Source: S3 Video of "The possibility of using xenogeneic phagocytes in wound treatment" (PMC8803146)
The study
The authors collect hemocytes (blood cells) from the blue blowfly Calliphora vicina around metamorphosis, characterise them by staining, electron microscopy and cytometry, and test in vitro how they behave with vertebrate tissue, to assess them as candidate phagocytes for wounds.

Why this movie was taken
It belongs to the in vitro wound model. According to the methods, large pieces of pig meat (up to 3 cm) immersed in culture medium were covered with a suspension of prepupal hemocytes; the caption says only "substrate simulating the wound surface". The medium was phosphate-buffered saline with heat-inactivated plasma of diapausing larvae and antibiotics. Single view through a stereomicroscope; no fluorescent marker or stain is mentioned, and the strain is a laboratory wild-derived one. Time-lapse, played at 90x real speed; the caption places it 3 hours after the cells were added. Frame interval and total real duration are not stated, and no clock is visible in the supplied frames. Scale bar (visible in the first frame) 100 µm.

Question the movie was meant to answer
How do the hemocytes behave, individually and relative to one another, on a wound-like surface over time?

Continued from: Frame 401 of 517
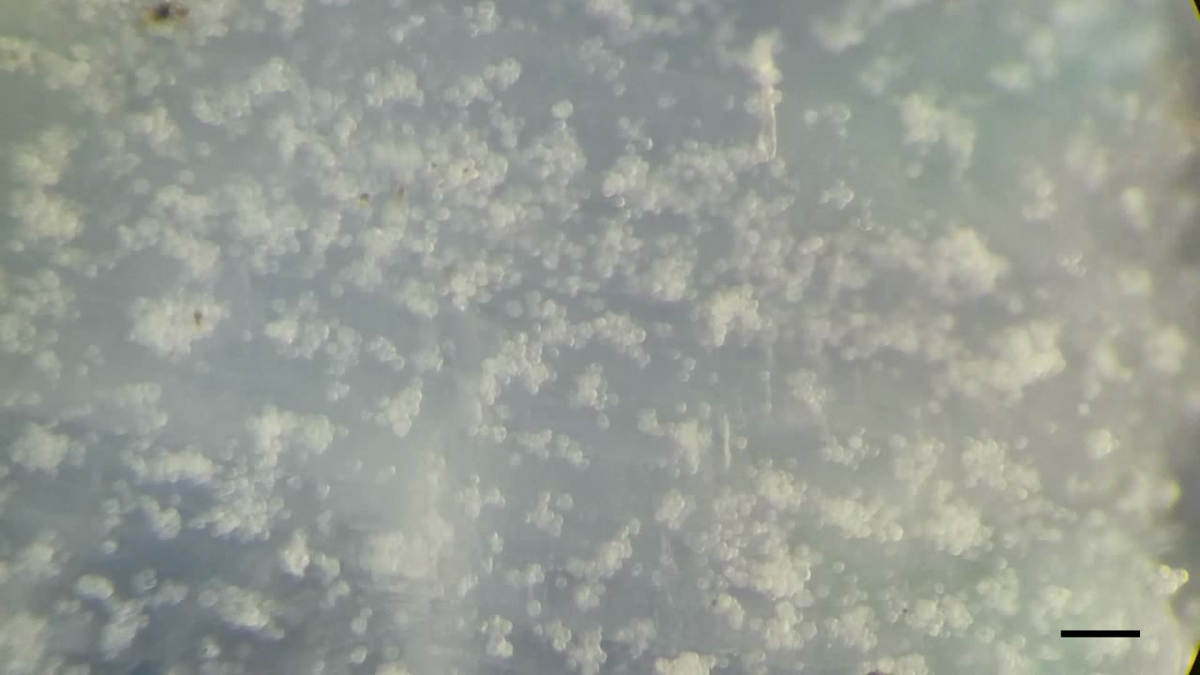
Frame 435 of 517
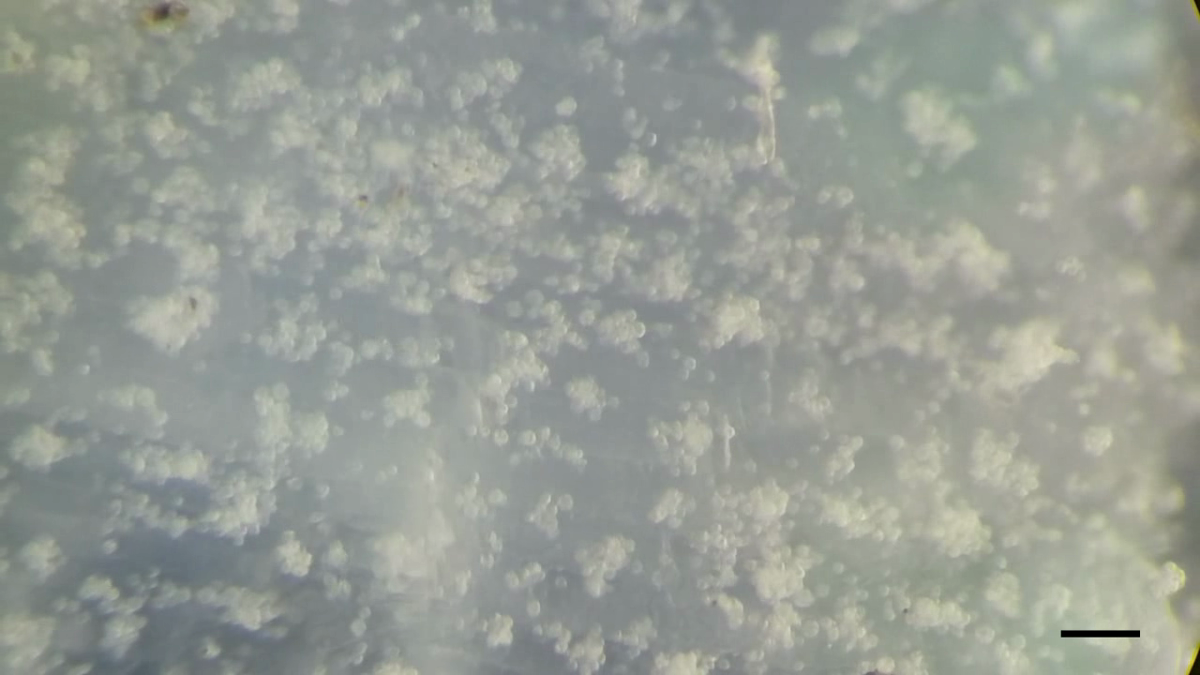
The hemocytes again reverse recent changes, and across the middle of the field gathering now outweighs loosening. The arch in the long-lived mid-field cluster fills in, so its opening was a temporary reshaping rather than the start of break-up. Nearby, a straggling row and the sloping band below it each draw into a rounded clump, probably as cells pull on neighbours while weakly held to the meat. On the left, the column that had joined its neighbour across the top first separates from it, then stands upright with contact mainly lower down.

The dark speck in the left cluster moves steadily by about a cell diameter, roughly 20 µm in probably two minutes, while the specks beyond it stay put and the cluster becomes elongated. This strengthens the idea that cells transport it, by pushing or dragging; cluster rotation is possible, and engulfment remains unproven. Gathering is still local, without common recruitment or visible damage to the meat.

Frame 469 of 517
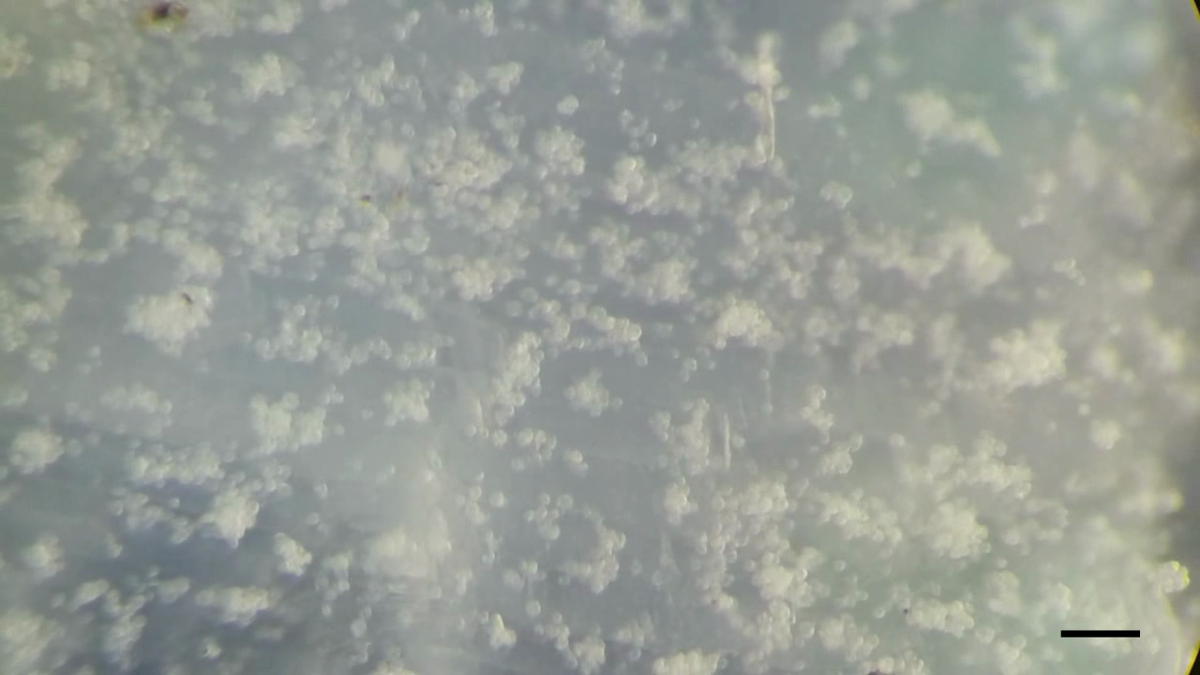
The hemocytes keep swapping contacts, and stretching, retraction and joining run side by side over probably about two minutes. Toward the upper right, a compact clump draws out early into two lobes joined by a neck and then keeps that shape. Below it, a large cluster gradually withdraws its pointed projection and rounds up. Both lie slightly out of focus, so single cells cannot be followed, but the fibres nearer the middle stay in place and argue against tissue drift.

In the middle, one clump extends into a chain that reaches its neighbour, while the clump recently formed from a straggling row opens into an arc, so that gathering too was reversible. On the left, the upright column and its neighbour merge again. Crawling cells pulling on exchangeable adhesions would explain all of these.

The speck in the left cluster moves about 8 µm, less than half the distance covered in the interval before, so its transport has slowed but not stopped; engulfment remains unproven. Neither common direction nor damage to the meat is visible.

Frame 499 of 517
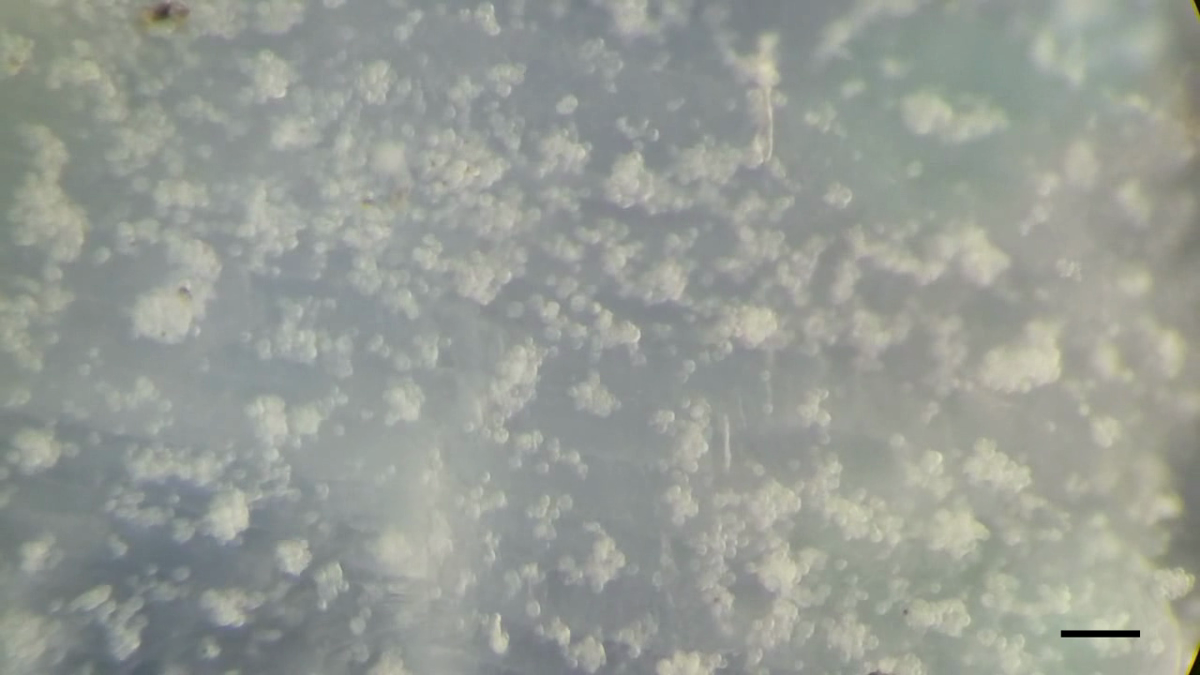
The hemocytes now pull several groups into tighter masses, over probably a little under two minutes. The large cluster toward the right edge, which had just withdrawn its projection, packs down further: its knobbly outline smooths early and it then stays dense. The cluster carrying the dark speck also rounds up and closes much of the gap to the group above it, while the speck moves about 10 µm in that direction, consistent with cells still carrying it; engulfment remains unproven. The mid-field arc draws back into a clump, another reversal.

Such packing probably reflects cells increasing contact with one another as they pull inward, though soft focus on the right hides single-cell outlines. Elsewhere, the column and its neighbour on the left begin to part again, and the two-lobed clump toward the upper right swings its smaller lobe level without losing the neck. Gathering dominates here but remains local, and the meat shows no visible damage.

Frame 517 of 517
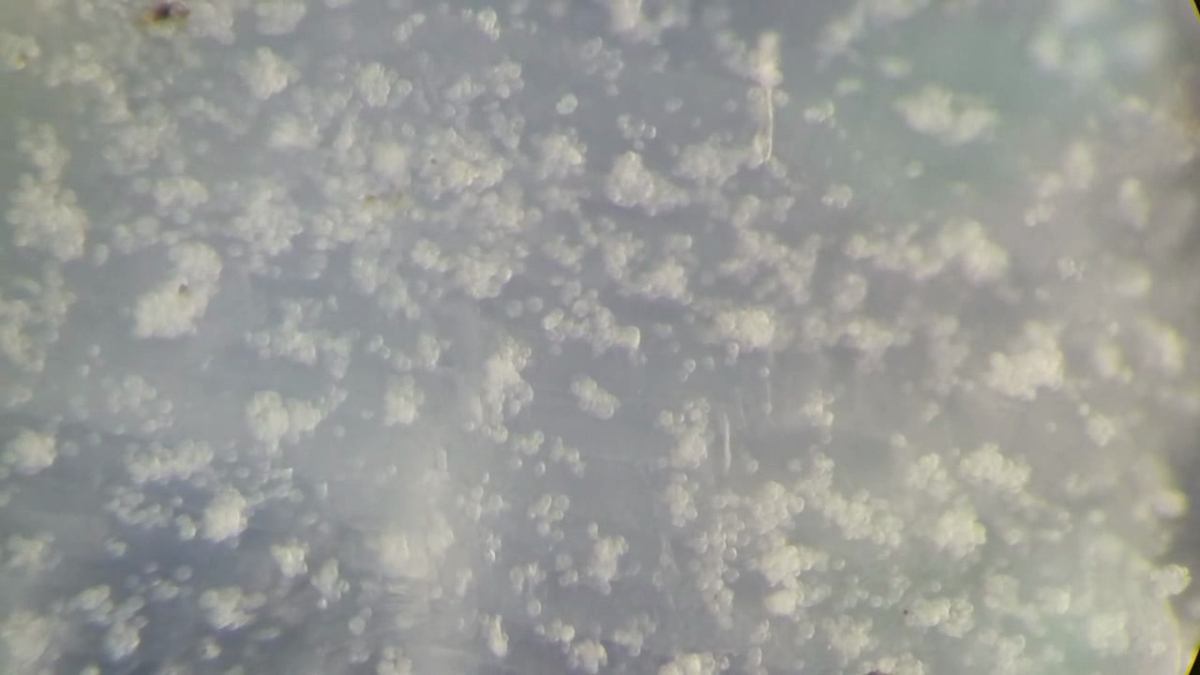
Over the last minute or so, the hemocytes keep remodelling their contacts, and compaction again dominates in the middle of the field. An isolated, knobbly clump draws in its projecting cells and becomes a compact oval, a branched clump below it rounds up, and loose cells above close into a band. On the left, the speck-bearing cluster joins the group above it, while the speck hardly moves. The column and its neighbour also close up again, so their parting was brief.

The dense cluster toward the right edge becomes knobbly again, suggesting its packing was partly reversible, although soft focus limits this. At lower right, a clump gains a lobe.

Across the movie, clustered hemocytes stay cohesive but continually exchange neighbours, probably by crawling and making and releasing weak adhesions. The pace slowed after the opening minutes, then rose roughly fourfold and stayed high to the end. Several lone round cells, by contrast, moved only about 3–12 µm after the first few minutes, so the visible movement belongs mainly to cells in contact with others. The number of aggregates hardly changes, so the exchange brings no net gathering. The cells form neither a sheet nor one clot, show no common recruitment, and do not visibly erode the meat; phagocytosis remains unproven here.

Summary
The system is a population of blowfly prepupal hemocytes on pig meat, filmed from about three hours after seeding. If playback is 25–30 frames per second, the movie spans roughly 26–31 minutes. At the start (frame 1) the cells already form separate, knobbly aggregates covering about a third of the tissue. Neighbouring cells rework their contacts from the first minute, while the meat itself still shifts by a few micrometres. By about frame 45 (2–3 minutes) the tissue is nearly still and the exchange has slowed to about a third of its opening pace. From about frame 120 it quickens again, reaching roughly four times the quiet level by frame 400 and staying there to the end, assuming a constant frame interval. Aggregates join, stretch, split and compact, often reversing within a few minutes. A mid-field cluster keeps its compact form until about frame 370 (18–22 minutes), opens into an arch by frame 385, then refills by frame 435. The probable mechanism is actin-driven crawling combined with weak, exchangeable cell-cell adhesion, but lamellae, traction and adhesion molecules are not visible.

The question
The movie answers this partly. Collectively, the hemocytes stay cohesive yet mobile: neighbouring groups exchange contacts over about one or two cell diameters, as comparing frames 85, 151 and 217 shows, and frames 401 and 435 show a reversal. Fixed debris that stays within a micrometre or two after the opening minutes argues against tissue drift. The number of aggregates stays nearly constant, no sheet or single clot forms, and no common direction or recruitment appears. Individually, five lone round cells that could be followed from frame 60 moved only about 3–12 µm in over 20 minutes, while another lone cell moved further and was lost near a group. These few cells were chosen because they were traceable, so they may not represent the rest; most cells are too crowded or blurred to follow. Phagocytosis, cell type and erosion of the meat are not shown. With no cell-free or killed-cell control, passive settling, local flow or tilting of clumps cannot be fully excluded.

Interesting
First, a dark speck in the left aggregate moves about 60 µm overall, nearly 50 µm of it after frame 327, as its cluster reshapes. Hemocytes may haul debris collectively. Movement with the cells is fairly certain; engulfment is not. Labelled inert beads with confocal imaging, with and without actin inhibitors, would separate internalisation from pushing.

Second, contact exchange slows and then speeds up about fourfold across the field, while aggregate number hardly changes. The cells may recover motility after a disturbance, or warm under the lamp. The rise is well supported because fixed debris shows none; its cause is unknown. Recording temperature and frame times, with a killed-cell control, would separate these. Some aggregates also end denser (left mass, frames 435–517), but covered area falls only slightly, so lasting compaction is uncertain.

Third, lone cells stay round and almost in place while clustered cells move. In Drosophila, rounded larval hemocytes are slower, and prepupal cells become spindle-shaped and crawl at about 0.4 µm per second (PMC3863427). The lone cells here may be inactive, dead or poorly attached to meat, needing neighbours for traction; this could limit coverage of a wound. Confidence is low because thin lamellae may be invisible. A viability dye, membrane labelling and comparison with glass or collagen would help.

